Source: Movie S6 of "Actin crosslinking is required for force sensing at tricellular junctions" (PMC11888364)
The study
The authors ask how the actin cytoskeleton at tricellular junctions, where three cells meet, responds to mechanical force in the living Drosophila embryo epithelium, and what the actin crosslinker Fimbrin does there.

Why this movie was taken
A laser is used to ablate the apical cortex of one cell, a way to raise tension locally at its tricellular junctions. Live stage 7-8 embryo. Left panel: myosin-II-mCherry (cyan). Right panel: Spider-GFP, a membrane marker (magenta), same field. The ablated cell is not marked in the first and last frames. The clock starts at 0 s, defined as the time of maximal area expansion after ablation, and runs to 170 s over 18 frames, about 10 s apart. The whole image is 40 x 20 µm, so each panel is about 20 x 20 µm.

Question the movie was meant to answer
Does myosin-II signal at tricellular junctions change after apical ablation, and if so where and when, relative to the shape of the cells?

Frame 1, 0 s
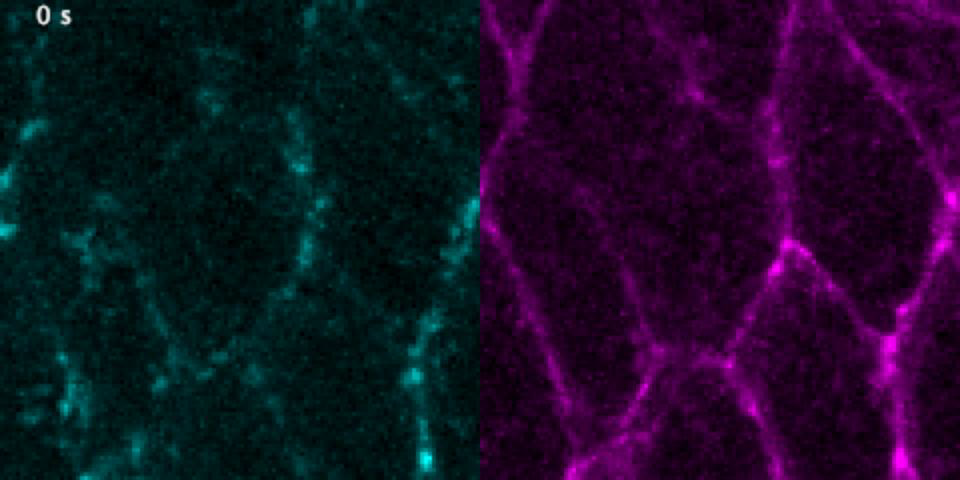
The epithelium of this stage 7-8 embryo is a single sheet of cells joined by adherens junctions just below the apical surface. Myosin-II pulls on actin in two pools there, a mesh across each apex and cables along the cell-cell borders. Borders converge at tricellular junctions, so these points must balance pulls from several directions, and their actin has to stay anchored under load. In the extending germband, myosin-II is known to be enriched on borders between anterior and posterior neighbours, and a pool at the vertices is known to come and go as the apices of unwounded cells shrink and expand (PMC6037471).

Ablating one cell's apical cortex removes its inward pull. The neighbours can then draw its outline outward, loading its corners, and the question is whether myosin-II responds there.

The cut has already been made: 0 s is maximal expansion, so the cell is at its widest and any recovery lies ahead. The large central cell is probably the target, since it is broad and has little myosin-II across its apex, but nothing marks it. Spider-GFP still traces much of its outline, though faintly on one side. Myosin-II is patchy, forming beaded stretches on the long borders either side of the neighbour with the sharply pointed base, while that neighbour's slanted lower borders carry little. The corner at the central cell's lower flank, sharp in Spider-GFP, already has the most myosin-II of the cell's corners, because the beaded band ends there; any later gain has to be judged against that start.

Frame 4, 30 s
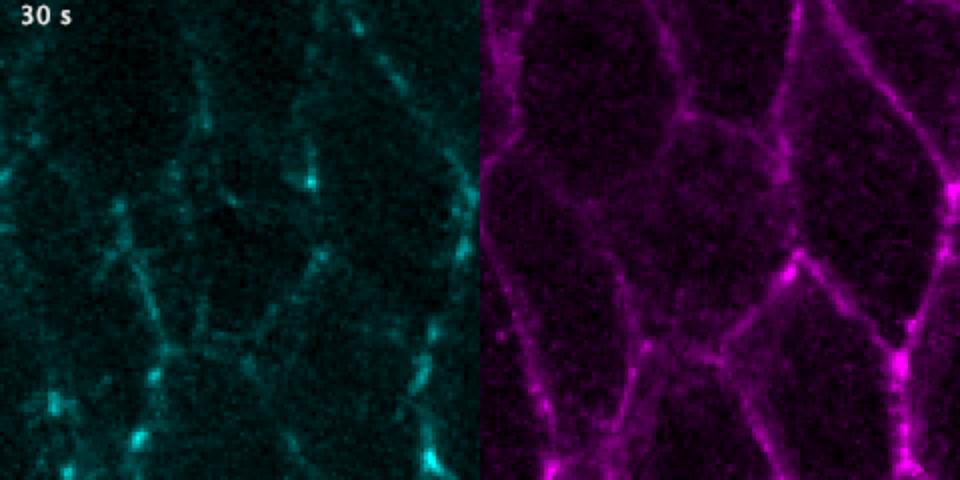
The probable target's outline is now resettling under uneven pulls, having lost only about a tenth of its apical area. Spider-GFP shows its upper corner stepping inward by just under 1 µm and the upper corner of the opposite flank, away from the pointed-base neighbour, moving in by about 0.7 µm. The lower-flank corner instead slides outward by about 0.6 µm, so the cell is probably still being stretched there.

Myosin-II redistributes more than it simply rises. The beaded band shared with the pointed-base neighbour loses almost half of its signal along its middle by 20 s, while the focus at its upper end, close to the upper-flank corner, brightens to about 1.7 times its starting peak by 30 s. The lower-flank corner dips and then returns to roughly its 0 s level, so only the upper corner has a net gain. Myosin-II flow or local turnover could do both, though Spider-GFP also dims between the foci, so part of that border may have tilted out of focus.

Myosin-II also nearly doubles along the opposite flank, forming a more continuous line. Faint streaks over the apex may be early cortical reassembly. The neighbour beyond that flank forms a bright patch over its own apex at 10-20 s that is mostly gone by 30 s, probably a medial pulse, and a border away from the target brightens too, so not every gain is necessarily a response to ablation.

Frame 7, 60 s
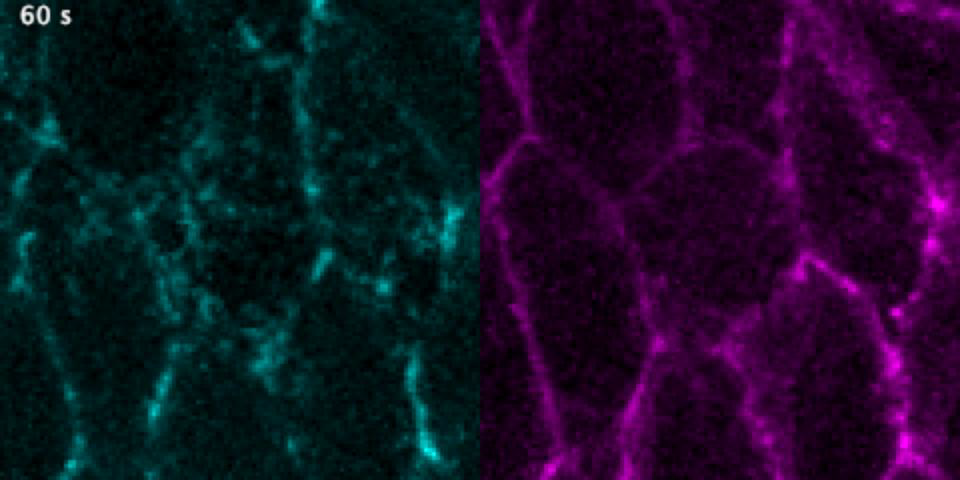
The probable target keeps closing, mainly from its upper side and the flank opposite the pointed-base neighbour, and its area is now roughly a quarter below that at 0 s. Spider-GFP shows its upper edge moving steadily inward by about 1 µm and rounding into an arc, while the lower-flank corner stays almost fixed.

Myosin-II at that corner recovers from its dip and passes its starting level. It forms a short rod by 50 s whose peak at 60 s is about 1.2 times that at 0 s and 1.5 times its 20 s low, while local Spider-GFP does not rise, so membrane crowding or focus alone is an unlikely cause. Recruitment to a loaded tricellular junction fits, but local flow or pulsing could also do this. The focus near the upper-flank corner falls back from its 30 s peak but persists.

Myosin-II also forms strands just inside the opposite flank, leaving the centre dark, so the cortex is probably reassembling from its edges. Patches collect beside the lower corner, and a cable now reaches the upper-flank corner from outside the target. The response is therefore broader than one vertex: the pointed-base neighbour gains myosin-II along its slanted lower border and in patches over its apex, and its base blunts, perhaps through a medial pulse of its own.

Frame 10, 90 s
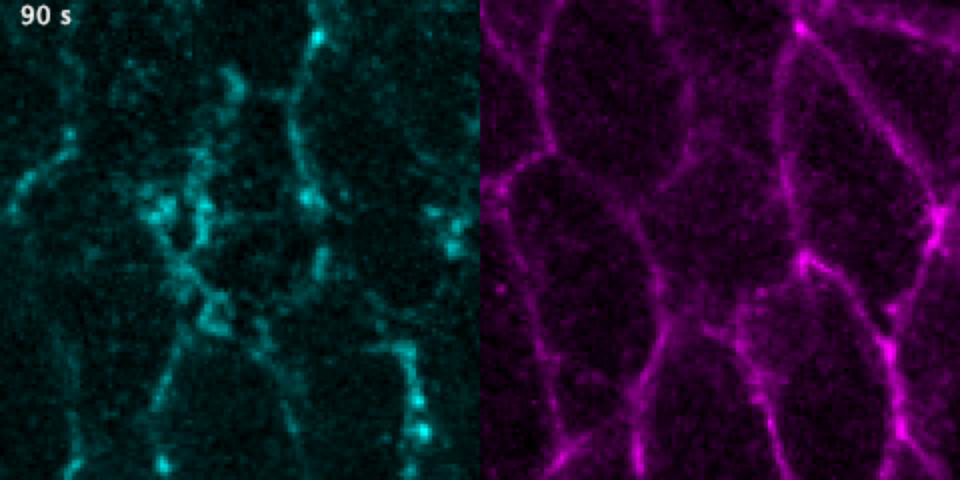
The probable target keeps closing, and its lower edge now joins in. Spider-GFP shows the upper corner of the flank opposite the pointed-base neighbour, the target's upper corner and both corners of its short lower border each moving in by roughly 0.6-0.8 µm, while the lower-flank corner again holds its place. The upper edge between corners is faint by 90 s.

Myosin-II now concentrates beside the opposite flank. Loose strands thicken from 70 s into a bright Y-shaped network: one arm follows the flank membrane, the other lies 1.5-2 µm inside, and the stem reaches the short lower border. Total myosin-II within the outline rises about 1.7-fold while the apex loses about a fifth of its area, so motors are being added and not only crowded together by shrinkage. Reassembled cortex contracting and pulling the flank inward would fit.

The corners behave differently from one another. The rod at the lower-flank corner persists near its 60 s level, while the focus near the upper-flank corner brightens again by about 1.4 times. In unwounded germband, about half of medial myosin-II flows run into vertices (PMC6037471), so neither gain has to be specific to the cut. The pointed-base neighbour's myosin-II gain and blunting have mostly reversed, and patches over the neighbour beyond the opposite flank peak at 70-80 s and fade, as medial pulses would.

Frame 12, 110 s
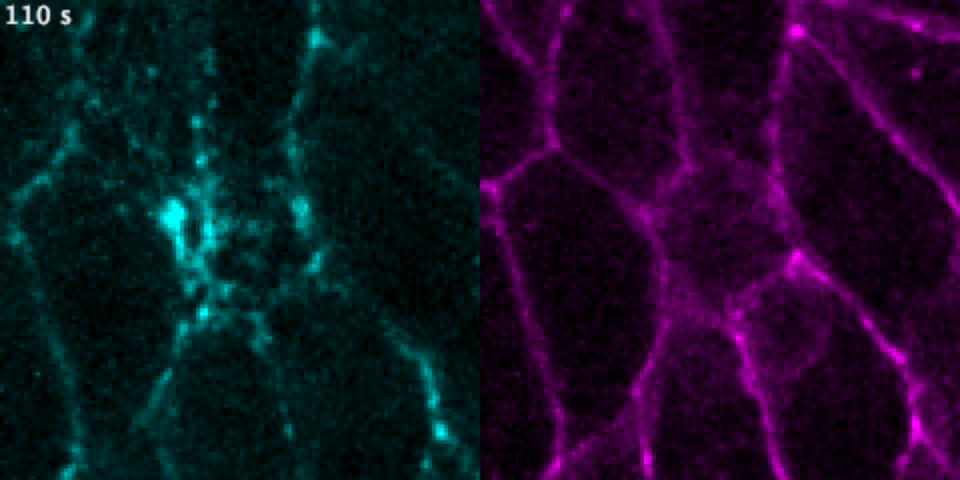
The probable target now contracts at its fastest, losing over a fifth of its area in 20 s as its rebuilt cortex tightens. Spider-GFP shows the upper corner of the flank opposite the pointed-base neighbour, the upper-flank corner and the lower rim's corner nearer that neighbour each moving inward by about 0.6 µm, and the long-fixed lower-flank corner starts to give by about 0.3 µm. The upper edge is visible again as an arc.

The patchy outer arm of the myosin-II Y gathers by 100 s into a compact focus at that moving opposite corner, and the focus persists at 110 s. This is now the strongest tricellular signal, fitting recruitment under load, though contraction of the arms could also concentrate motors there. The arms draw closer, and faint strands reach into the once-dark centre, supporting edge-inward cortical reassembly. Both foci beside the pointed-base neighbour persist as their shared border shortens by about 0.5 µm, and the lower-flank rod brightens slightly. Myosin-II patches also gather over the apex of the neighbour above the opposite flank, so contractile activity is not confined to the target.

A rounded Spider-GFP outline appears inside the cell below, without matching myosin-II; it is perhaps a bulging apex crossing the focal plane.

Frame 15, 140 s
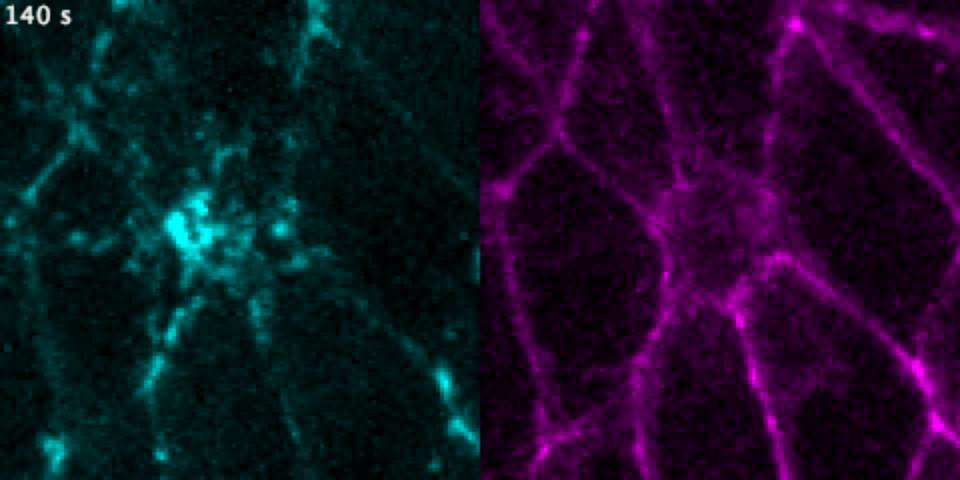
The probable target's closure now involves its whole rim, as rebuilt cortex gathers into a dense contractile cluster. Spider-GFP shows its corners moving inward by roughly 0.4-0.8 µm, including the lower-flank corner, which had barely moved between 40 and 100 s and now shifts inward steadily and blunts. Grainy Spider-GFP also increases across the small apex, fitting apical membrane crumpling as area falls, though the apex may simply have risen into focus.

The myosin-II Y shortens: by 120 s its stem separates from the lower border, and by 140 s its arms and corner focus form a compact, ring-like knot just inside the opposite flank's upper corner. Total myosin-II within the outline no longer rises while the apex loses nearly a third of its area, which supports contraction concentrating motors already there, although the knot is too bright to measure fully. Not all that corner's signal need be junctional recruitment. The upper-flank focus splits, and its brighter part sits about 0.5 µm inside the flank. The lower-flank corner keeps a rod of fairly steady strength while it yields, so its movement does not follow a local change in myosin-II. Probably it is pulled by the contracting apex.

Beyond the opposite flank, myosin-II patches reappear over the neighbour's apex, as near 10-20 s and 70-80 s, perhaps its own recurring medial pulse.

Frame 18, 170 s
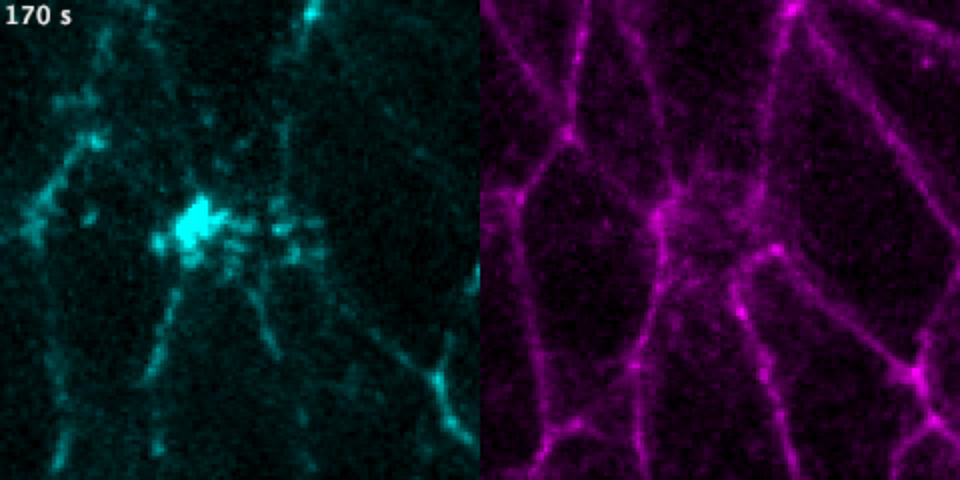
The probable target's closure slows to about half its previous rate while its contractile cluster becomes denser. Myosin-II's ring-like knot fills in by 150 s and stays just inside the opposite flank's upper corner, yet Spider-GFP shows that flank no longer moving inward. Gathering motors therefore does not translate directly into local shortening, perhaps because neighbours resist. The clearest shift is on the lower rim, whose corners move inward by about 0.7-0.8 µm; the lower-flank corner moves about half as far and keeps its myosin-II, now as bright puncta.

The neighbour beyond the opposite flank supplies a likely counterpull. Its myosin-II patches gather into a focus just outside the target by 160 s, still bright at 170 s although the scattered patches fade, as its outer border moves inward by roughly 0.5 µm. This supports my earlier guess of a medial pulse. That neighbour's far corner, which does not touch the target, also brightens about 1.7-fold, so vertex gains are not unique to the target.

Overall, myosin-II persists as a rod at the lower-flank corner and accumulates much more strongly beside the opposite corner, there mostly within rebuilt cortex. Apical contraction may explain much of that larger signal, so force-driven junctional recruitment remains possible rather than isolated.

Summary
In this epithelium, cells balance actomyosin pulls across their apices and along their borders, and the loads meet at tricellular corners. At 0 s the probable ablated cell was stretched to its widest, with little apical myosin-II, consistent with lost inward pull. By 30 s its upper side had begun to move in, its lower-flank corner had slid outward, and myosin-II was redistributing along the flank between. By 60 s myosin-II strands had appeared inside the opposite flank and left the centre dark, which suggests cortex rebuilding from the edges. These strands thickened into a Y-shaped network by 90 s, and closure was fastest at 90-110 s. The network shortened into a knot by 140 s and filled in by 150 s. Spider-GFP shows the outline shrinking from roughly 7-8 µm across at 60 s to about 4-5 µm at 170 s, to about a quarter of its 0 s area. Total myosin-II within the outline rose more than threefold by 110 s, so motors were added; after that it stopped rising while the apex kept shrinking, so concentration by contraction became likely. Closure was uneven: the lower-flank corner barely moved between 40 and 100 s. Resistance from neighbours probably contributed, but tension was not measured.

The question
The movie answers this partly. Myosin-II does change at tricellular corners, but not uniformly. A focus near the upper-flank corner peaked at 30 s, fell, and brightened again from 80 s. At the lower-flank corner myosin-II dipped, formed a short rod by 50-60 s while that corner was almost fixed, and kept it to 170 s, at about 1.1-1.5 times the 0 s peak. The strongest signal arose just inside the opposite flank's upper corner from 100 s and became a dense knot at 140-170 s, as the apex shrank. The lasting rod best fits junctional recruitment; the late knot may be mostly contracting medial cortex. However, corners that do not touch the target rose and fell about as much as the rod, and in unwounded germband vertex myosin-II cycles with apical area (PMC6037471). No pre-cut frame, target mark or uncut control is shown, so cause remains unproven.

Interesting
1. The knot forms off-centre and fills in while the adjacent flank has stopped moving. Rebuilt cortex may be anchored unevenly, or neighbours may resist. The position is clear, the cause a guess. Cutting the flank's outer connections, or tracking actin and E-cadherin, would test this.

2. The border cable above the upper-flank corner carries strong myosin-II at 60-100 s but less than half of its peak along its lower part at 140-170 s, although Spider-GFP still shows the membrane. The border may be unloaded, or its myosin-II may turn over or drift in focus. I am moderately sure of the loss. Z-stacks and recoil after cutting that border at each stage would test it.

3. By 140-170 s neighbouring borders radiate from the shrunken cell, several nearly straight, resembling a rosette. Closure may pull on surrounding cells and perhaps bias their rearrangement. The geometry is clear, but the outcome is unseen. Longer tracking against uncut embryos, with laser cuts of radial borders, would test it.

